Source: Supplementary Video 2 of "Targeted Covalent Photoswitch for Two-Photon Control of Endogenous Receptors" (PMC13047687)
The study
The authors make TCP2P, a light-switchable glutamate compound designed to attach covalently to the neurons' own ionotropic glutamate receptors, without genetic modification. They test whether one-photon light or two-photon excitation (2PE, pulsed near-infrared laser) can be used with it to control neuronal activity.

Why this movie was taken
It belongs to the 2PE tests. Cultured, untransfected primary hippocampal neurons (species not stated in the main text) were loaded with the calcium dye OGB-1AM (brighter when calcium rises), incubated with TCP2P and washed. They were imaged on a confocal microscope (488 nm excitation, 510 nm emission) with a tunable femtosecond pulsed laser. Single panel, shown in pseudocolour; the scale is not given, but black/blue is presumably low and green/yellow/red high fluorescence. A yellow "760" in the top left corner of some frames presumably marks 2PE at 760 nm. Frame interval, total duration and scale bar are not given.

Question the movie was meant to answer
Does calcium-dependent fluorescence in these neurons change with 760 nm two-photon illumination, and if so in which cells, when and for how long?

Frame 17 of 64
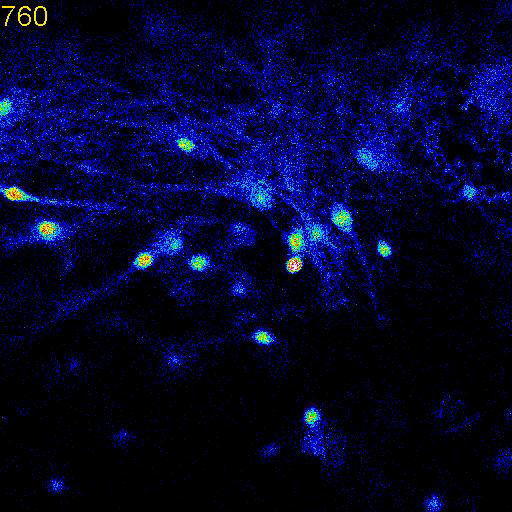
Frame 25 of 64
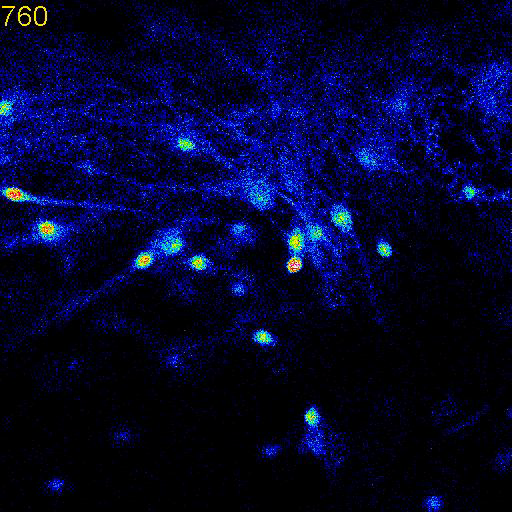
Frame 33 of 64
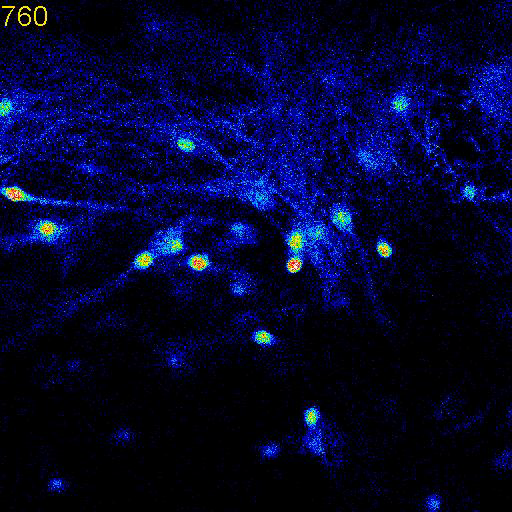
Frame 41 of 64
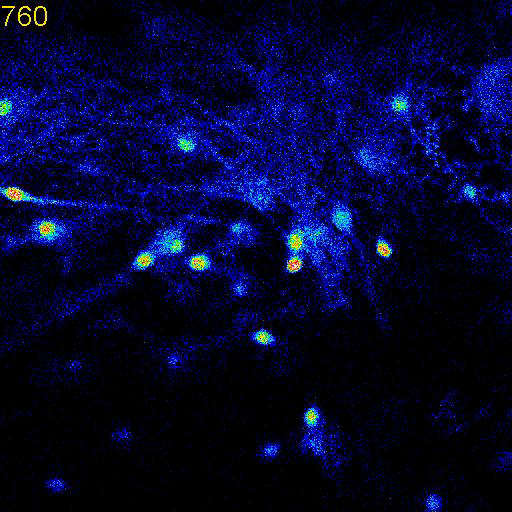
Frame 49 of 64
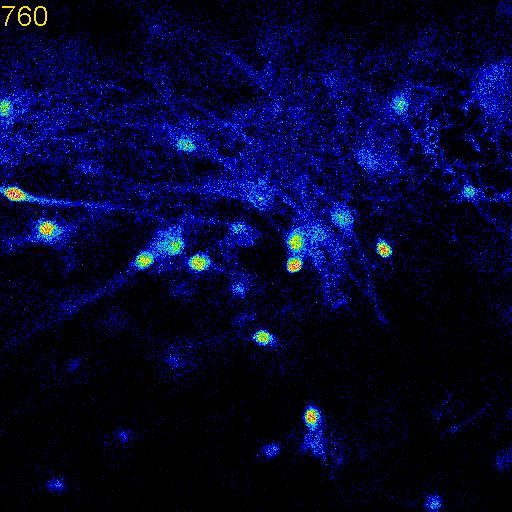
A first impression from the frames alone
One of two touching neurons jumps to the display ceiling within a frame of the 760 mark; its neighbour never rises and drifts slightly down. Seen: both somata are at rest at frame 15. By frame 16-17 the lower one is clipped and stays so for many frames, then relaxes to about a third of its rise by frame 64. The upper one shows no clear rise and looks slightly dimmer late. Established: two-photon excitation is confined to a focal volume, and receptor expression varies between neurons. Inference: drive is cell-autonomous, or the laser region stops at the boundary between the cells; contact, spilled glutamate and heating do not spread it. The single-frame onset differs from every later responder, so this cell may be the only directly driven one.

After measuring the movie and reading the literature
One neuron lights up, its close neighbour doesn't
When the infrared laser label appears, one nerve cell brightens within a single frame while the cell beside it never clearly responds; such mismatched neighbours also occur under light covering the whole field, so the mismatch needs no laser boundary, but its cause was not tested.

The decisive tests cannot be run here: there is no scan-region map, no TCP2P-free or blocked movie, and no proof that the upper soma can respond. What follows separates what is seen from what is guessed.

Seen, in one pair: the 760 label appears at frame 15 with both somata at rest. At frame 16 the lower one jumps from colour index 6.3 to 12.4 and a third of its pixels turn white; by frame 64 about a quarter of the displayed rise remains. No other soma of 22 makes a comparable jump. The upper soma makes no step and ends slightly dimmer, with a weak mid-movie rise in its core that its top half does not share. Drift and colour-map choice are excluded. A dim gap lies between the cell bodies, so 'touching' is not shown.

A thin process near the pair also brightens at frame 16 and runs past another soma that does not rise. Its link to the lower soma is too faint to be sure it belongs to that cell.

Across the field 11 of 22 somata rise, at frames 16-45, and 7 dim. A second soma starts at 16-17, so the lower cell is not unique in onset, though it is in speed. Later onsets are not reliably ordered by distance, but ten cells cannot exclude recruitment.

The silent neighbour needs no laser boundary. Under whole-field 380 nm light in the other movie, 3 of 5 close pairs are also mismatched, in one cluster strikingly so. In both movies mismatches are as common as chance predicts, so being close neither helps nor hinders visibly; with eight pairs this is weak. The single-frame jump, in contrast, does not repeat: 0 of 9 responders there.

The simplest account is that neurons differ in receptors and excitability. The paper shows that AMPA/kainate block stops 380 nm firing and that untreated cells do not brighten at 760 nm on average. Other work describes a minority of inhibitory hippocampal neurons that answer such agonists first. The lower soma resembles them, but its identity is untested. Heterogeneity does not by itself explain the unique speed or the dimming cells; a restricted scan, injury of one cell, or an unresponsive upper soma remain possible.

The paper cites this movie for a rapid rise and plots synchronous responders; I found no mention of silent neighbours or the spread of onsets. This is a confirmed single example of a known kind of variability, of modest interest.

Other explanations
Likelihoods overlap and need not sum to 100.
1. Laser region or focus covered the lower soma but not the upper: 15%. For: region unpublished; the parent study scans selected areas or the whole field; the jump is unique. Against: 11 of 22 somata rise across the field; discordance occurs without a focused beam.
2. Upper soma unable to respond or report: 15%. For: no positive control. Against: not clipped; a brighter-resting soma (x15,y194) still rises.
3. Lower soma is the only directly driven cell and the rest are recruited: 10%. For: staggered onsets, unique speed, positive distance trend. Against: another soma starts at 16-17; onset against distance rho 0.46, P=0.18, n=10, inconclusive; video 1 is staggered too.
4. Laser injury of the lower cell: 8%. For: abrupt, large, one cell only. Against: stable shape and position, gradual recovery; untreated averages do not rise, which cannot exclude one cell.
5. Coincident spontaneous event: 5%. For: one event in one movie, baseline only 14 frames. Against: nothing comparable in 22 somata.
6. Drift, splice, display or direct dye excitation: under 2%. Other somata do not jump at frame 16.

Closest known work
Nearest: PMC12839610 (passages opened). Hippocampal cultures; domoate gives an immediate calcium rise in GABAergic neurons with calcium-permeable kainate/AMPA receptors and a delayed rise in others. Same: non-simultaneous responses to one AMPA/kainate stimulus. Differs: bath agonist, no photoswitch, no neighbour comparison.
PMC8705177 (passages opened): 15±3.6% of neurons give a sustained rise to domoate; most others oscillate after 17±4 s.
PMC6385291 (passages opened): parent photoswitch; cells without the engineered receptor do not respond. Same cell-autonomy; differs in transfected receptor.
PMC4961765 (passages opened): TCP9; photocurrents absent in DRG neurons that do not respond to glutamate. Differs: one-photon, patch clamp.
PMC4560805 (search abstract only): diffusible two-photon NMDA-receptor switch.
Left as new: one example of a one-frame responder beside a silent soma with a two-photon tethered switch on native receptors; no new principle.

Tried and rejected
Drift (≤0.1 px), colour-map choice, light spill between ROIs (core and top-half agree), whole-field laser bleed-through, and a pre-label null for the process. Detector false positives: 0 of 22. Distance-ordered spread: not significant, not excluded. Proximity effect on discordance: none found, low power. Withdrawn from my first version: that the process surely belongs to the lower soma, so that the whole neuron was activated. Not explained: 7 of 22 somata dim after the label; bleaching, focus and calcium loss were not separated, so the upper soma's late dimming is not interpreted.

